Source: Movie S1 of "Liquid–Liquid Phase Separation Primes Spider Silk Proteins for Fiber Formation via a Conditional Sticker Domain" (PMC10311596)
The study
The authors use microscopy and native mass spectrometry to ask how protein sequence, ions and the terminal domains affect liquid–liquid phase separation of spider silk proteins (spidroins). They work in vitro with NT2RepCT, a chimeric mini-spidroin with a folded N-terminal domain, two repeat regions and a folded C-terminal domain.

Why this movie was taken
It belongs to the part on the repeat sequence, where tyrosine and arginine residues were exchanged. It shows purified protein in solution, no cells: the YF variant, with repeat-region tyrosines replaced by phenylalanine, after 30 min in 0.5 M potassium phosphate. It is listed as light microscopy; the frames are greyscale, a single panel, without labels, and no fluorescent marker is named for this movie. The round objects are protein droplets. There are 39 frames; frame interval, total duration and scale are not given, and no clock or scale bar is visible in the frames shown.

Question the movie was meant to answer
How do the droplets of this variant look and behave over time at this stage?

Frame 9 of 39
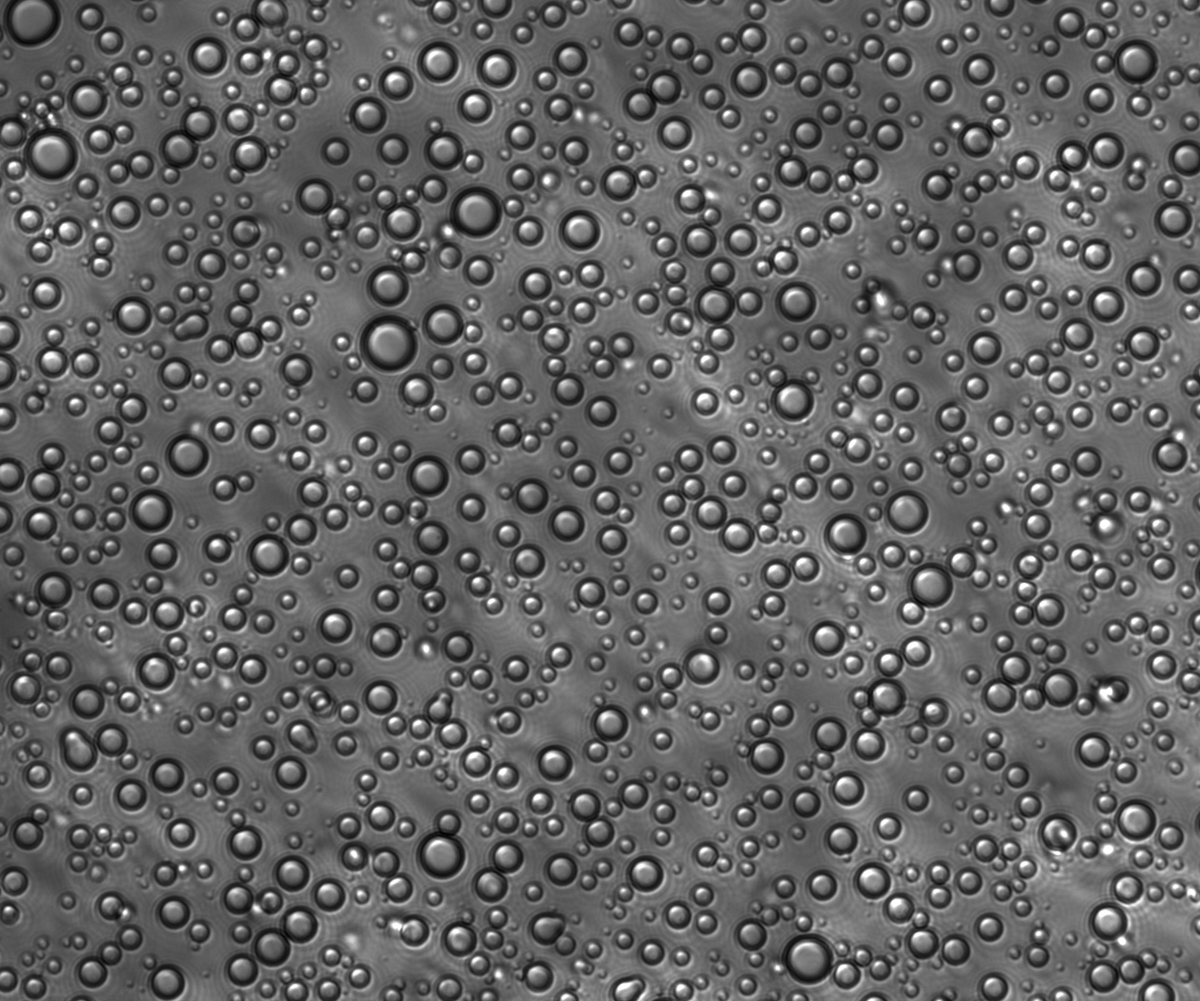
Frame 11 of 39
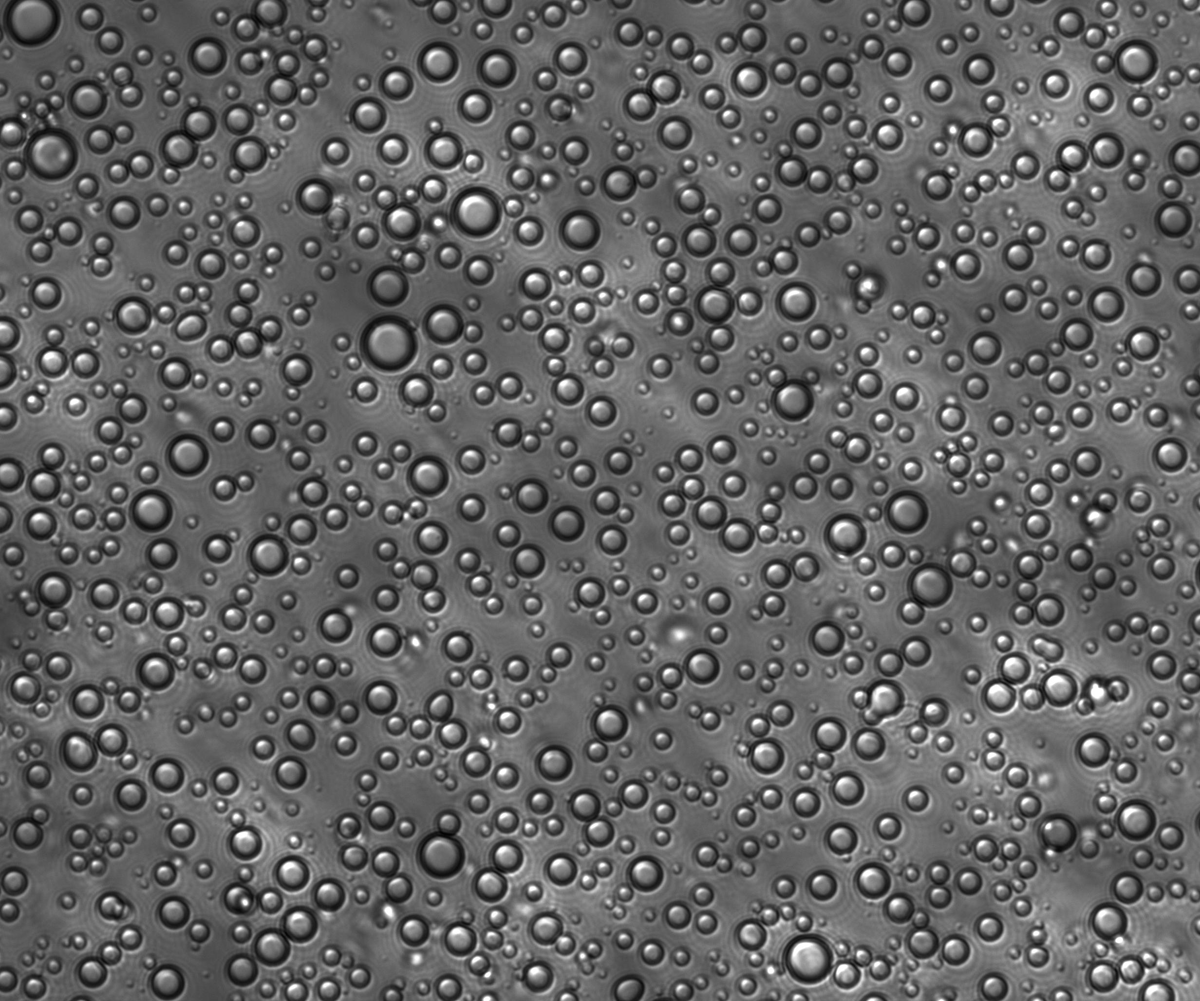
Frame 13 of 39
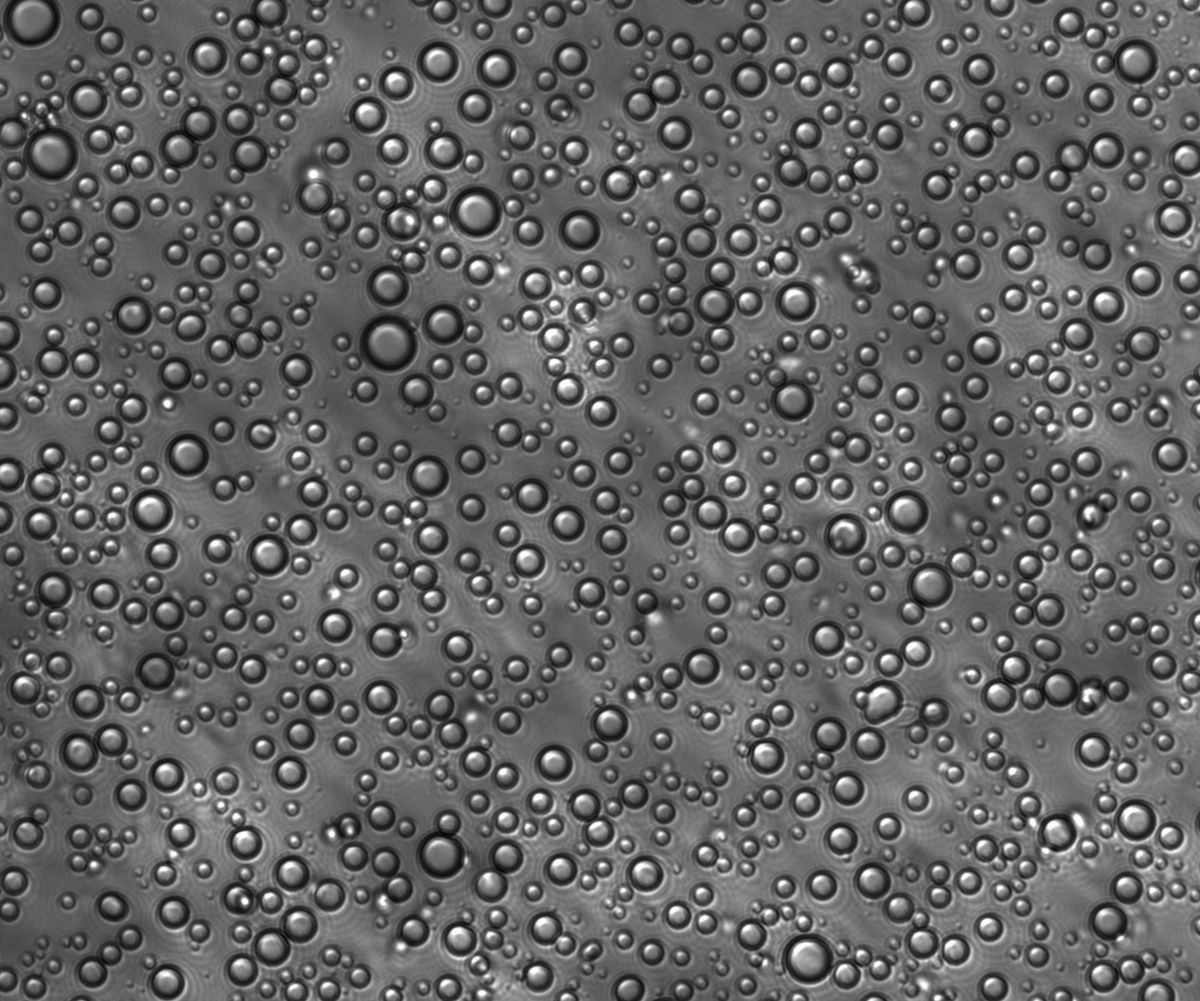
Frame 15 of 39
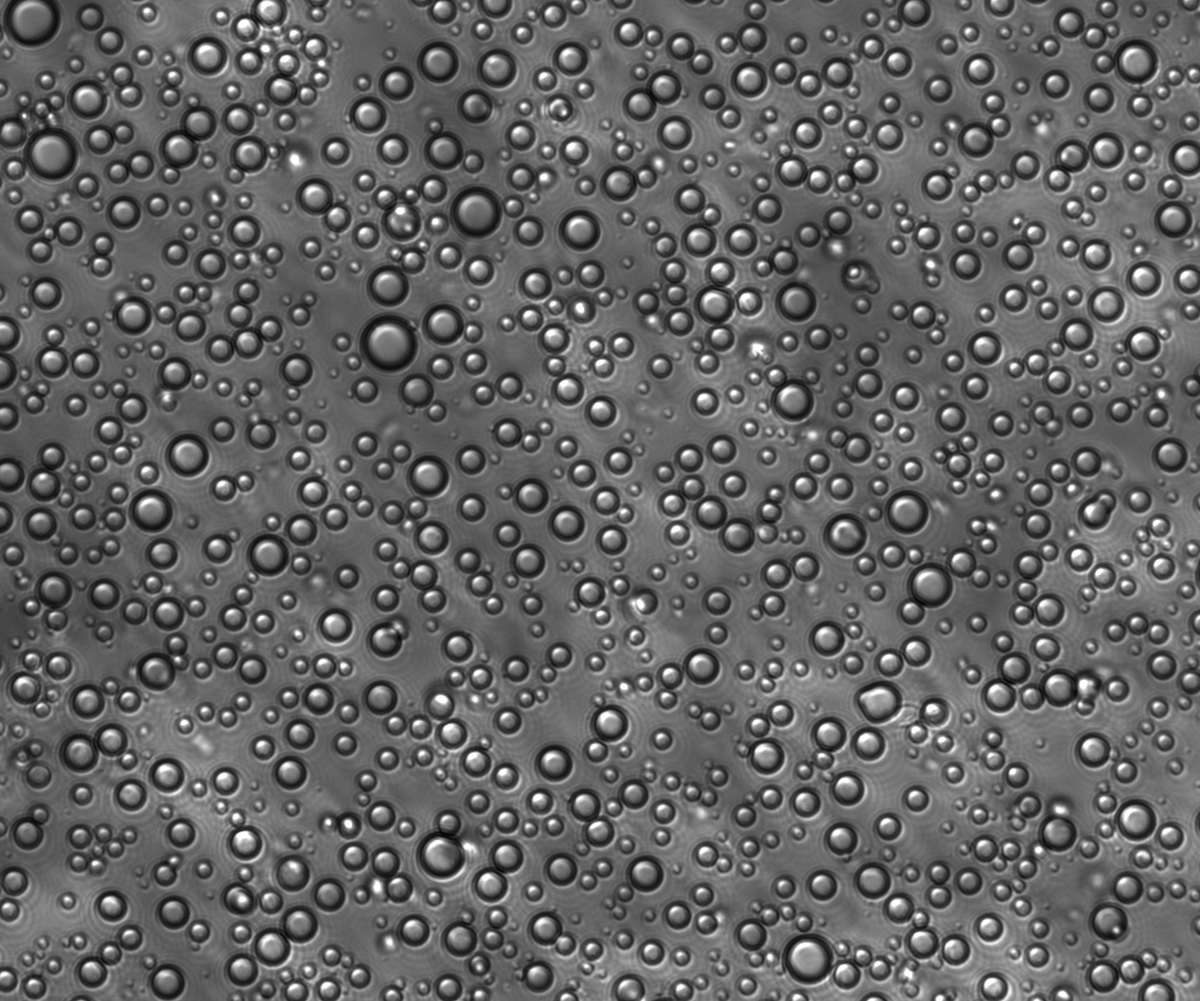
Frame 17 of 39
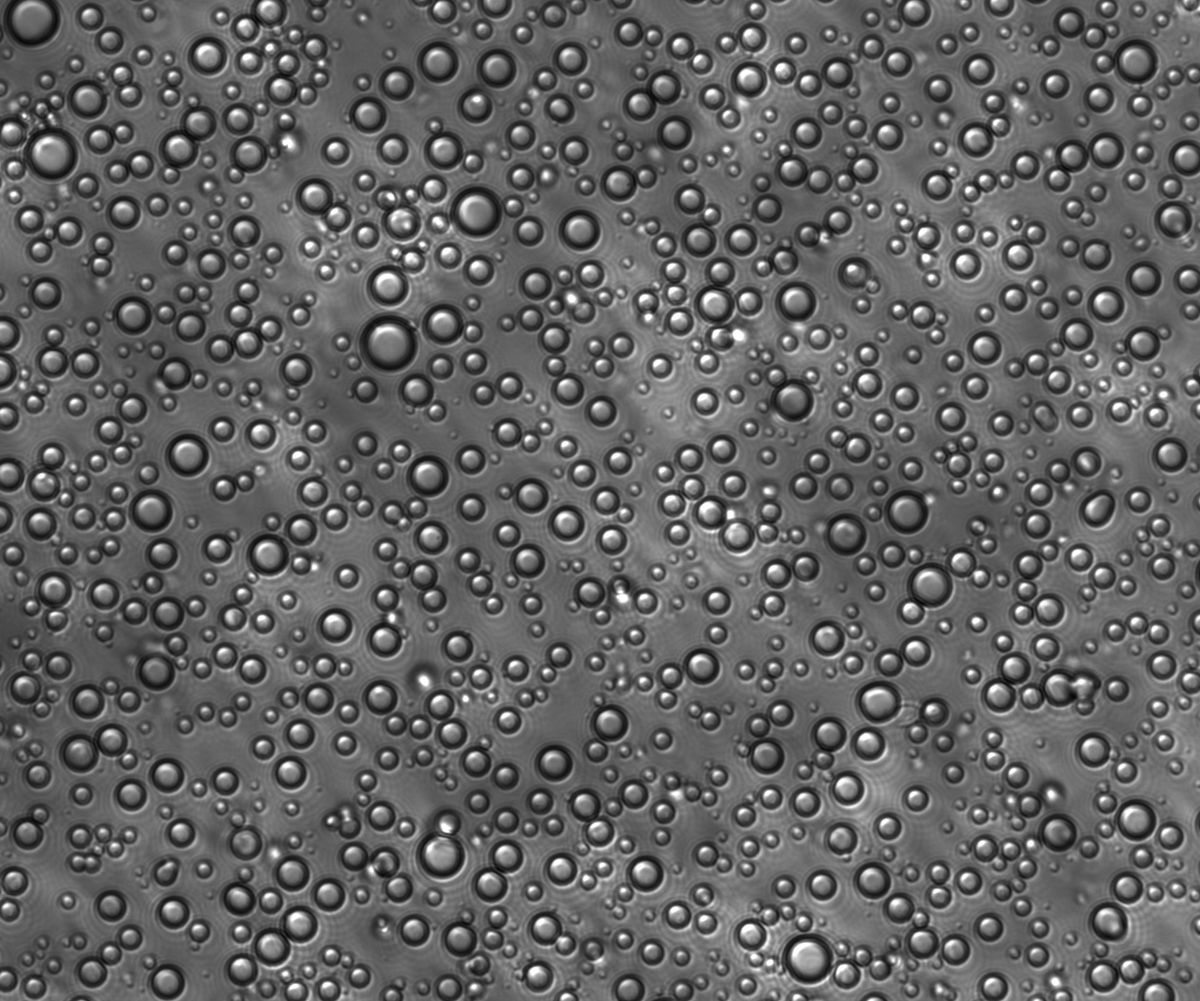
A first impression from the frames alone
Arrivals wait many frames against settled droplets, then fuse and relax in a few. Seen: a bright visitor reaches a settled droplet by about frame 8, stays beside it with a complex outline until about frame 15, is pear-shaped at 16 and nearly round by about 19-21. A second visitor stays next to the lower-right cluster from about frame 8-9, and a waist appears only near 17. Waiting therefore seems several times longer than rounding. Inference: the slow step is opening the interface (film drainage, or a surface layer of charged folded terminal domains), not flow of the dense phase. A fluid interior with a resistant surface is not explained by swapping sticker residues in the repeats, and it suggests two separately tunable properties.

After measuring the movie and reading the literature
Some silk droplet pairs wait before merging
In one movie of spider-silk protein droplets, a few neighbours that look like they are touching sit side by side for roughly nine to twenty frames before merging, but two of the three waits first pointed out were mostly droplets still sinking or rolling into place, and true contact could not be shown for any pair.

First, what could not be tested. Contact between droplets needs height information, the timing needs a frame interval, and a role for terminal domains needs a variant movie. None exists, so the proposed cause is untested.

The finding says that arrivals wait many frames beside settled droplets, then fuse and relax in a few. The relaxing half is right: in 11 fusions the merged body rounds with an e-folding time of 0.9-4.3 frames, longer for larger bodies. Full rounding takes about 3-9 frames.

The waiting half holds in few cases. I could read a wait, or its lower bound, in 7 of the 11. In two it is clearly longer than rounding, in two it is shorter, and in three the start was not filmed and the bound is about equal to rounding.

Of the reader's three events, one supports a long wait. In the first, the visitor overlaps its host while out of focus, becomes as sharp as settled droplets at about frame 11-12 and fuses at 14-16, so the in-plane wait is about 3-4 frames. In the second, the visitor rolls over other droplets and meets its final host only about 1-3 frames before the neck. The third stays about nine frames near focus, but its spacing fluctuates.

The strongest case was not in the reader's list. A pair at the upper left, both in focus, appears to overlap for about 20 frames with under 1 px change in spacing, then fuses and rounds in about nine. This goes against my reading, as do two pairs with nearly constant spacing before fusing. Also, 17 of 25 close pairs never lost a member, which fits either an unresolved gap or a barrier.

Settled droplets barely move, so a small gap between them could look like contact. In two of two cases where one fusion pushed a droplet against its neighbour, the next fusion followed within about 1-3 frames. Charge is a poor candidate barrier at 0.5 M phosphate (established knowledge).

The source says these droplets keep fusing after 30 min and gives no contact or rounding times in what I read; its Figure 1c and Figure S1 are stills. The nearest paper I opened already describes size-scaled rounding of silk coacervates; slow, approach-limited merging is known elsewhere.

My reading: mainly settling, rolling and immobility, with possible film drainage in one pair.

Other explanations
Slow drainage of a plain liquid film at real contact: about 20% as main cause. For: (122,85), and a flattened-looking facing edge at (1045,650). Against: contact unresolved, no z-stack; two pushed-together contacts opened fast; (1045,650) was still closing, about 17.4 to 16.6 px in frames 3-9.
Protein-specific surface barrier (charged folded terminal domains): about 5%. For: no direct evidence; the 17 of 25 persistent close pairs are compatible with it but equally with a gap. Against: at 0.5 M potassium phosphate charge is screened to below 1 nm (established knowledge); fast fusions occur in the same field. Untested: no domain-deleted movie. Fig S1 stills of NTD- or CTD-lacking protein show irregular merged shapes at 60 min but no contact times.
Pure z-separation in every case (the reader's refuting condition): <15%. Fits A and B; not the in-focus settled pairs, although a small height offset at (122,85) is possible.
Imaging or splice artefact: unlikely.

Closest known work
Nearest: PMC6123624 (opened at passages): engineered three-block silk proteins; liquid-like coacervates fuse and round with size (about 0.033 s/um), phosphate-induced ones do not coalesce. Same: size-dependent rounding, silk droplets. Differs: other proteins, no waiting time in the passages read. Left as new: only the frame-count description of waits in this YF movie.
PMC10311596 (source, opened): droplets keep fusing; no times.
PMC11053090 (opened at passages): coacervates coalesce slowly by settling and Brownian motion; high surface charge would hinder it. Approach-limited merging, different material.
PMC11243323 (opened at passages): unexpectedly long coalescence of water drops at an oil interface; macroscopic.
PMC8514506 (opened at one passage): condensate shear relaxation; fusion dynamics by abstract.
PMC11788481 (opened at passages): simulated arrest of coalescence by slow sticker exchange (abstract).
PMC11557605 (opened at passages): spidroin review, mentions fusion.
PMC13183982 (opened at one passage): cantilever-controlled fusion.
PMC11140758 (abstract only): interface mobility and charge in bubble and drop coalescence.

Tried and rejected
Peak brightness as a focus measure: A's visitor lies within the settled range (93-160), so it does not show defocus. Core sharpness separates A only; it does not separate the third body (66-102, settled 51-104), and A's visitor positions were picked by hand. Ring-fit tracking of (122,85) jumped and was dropped for template tracking, so its rim overlap is judged by eye. Template tracking of control (442,855) failed, and controls (766,531), (838,438), (1131,969) have jumps. Area and shape fits that merged neighbours were replaced by the core fit. Single-frame segmentation outliers remain, e.g. (440,707) frame 16 and (1045,650) frames 19-20; the (440,707) tau is doubtful (fitted end 1.24), and (243,115) and (1000,850) end before fully round. Fusions were found by eye from a difference map, so the 11 are not a random sample. No fusion hazard is quoted because automatic losses include detection failures.
Changed on re-check: the earlier ratio of 8 for (122,85) compared a wait with an e-folding time; against full rounding it is about 2.

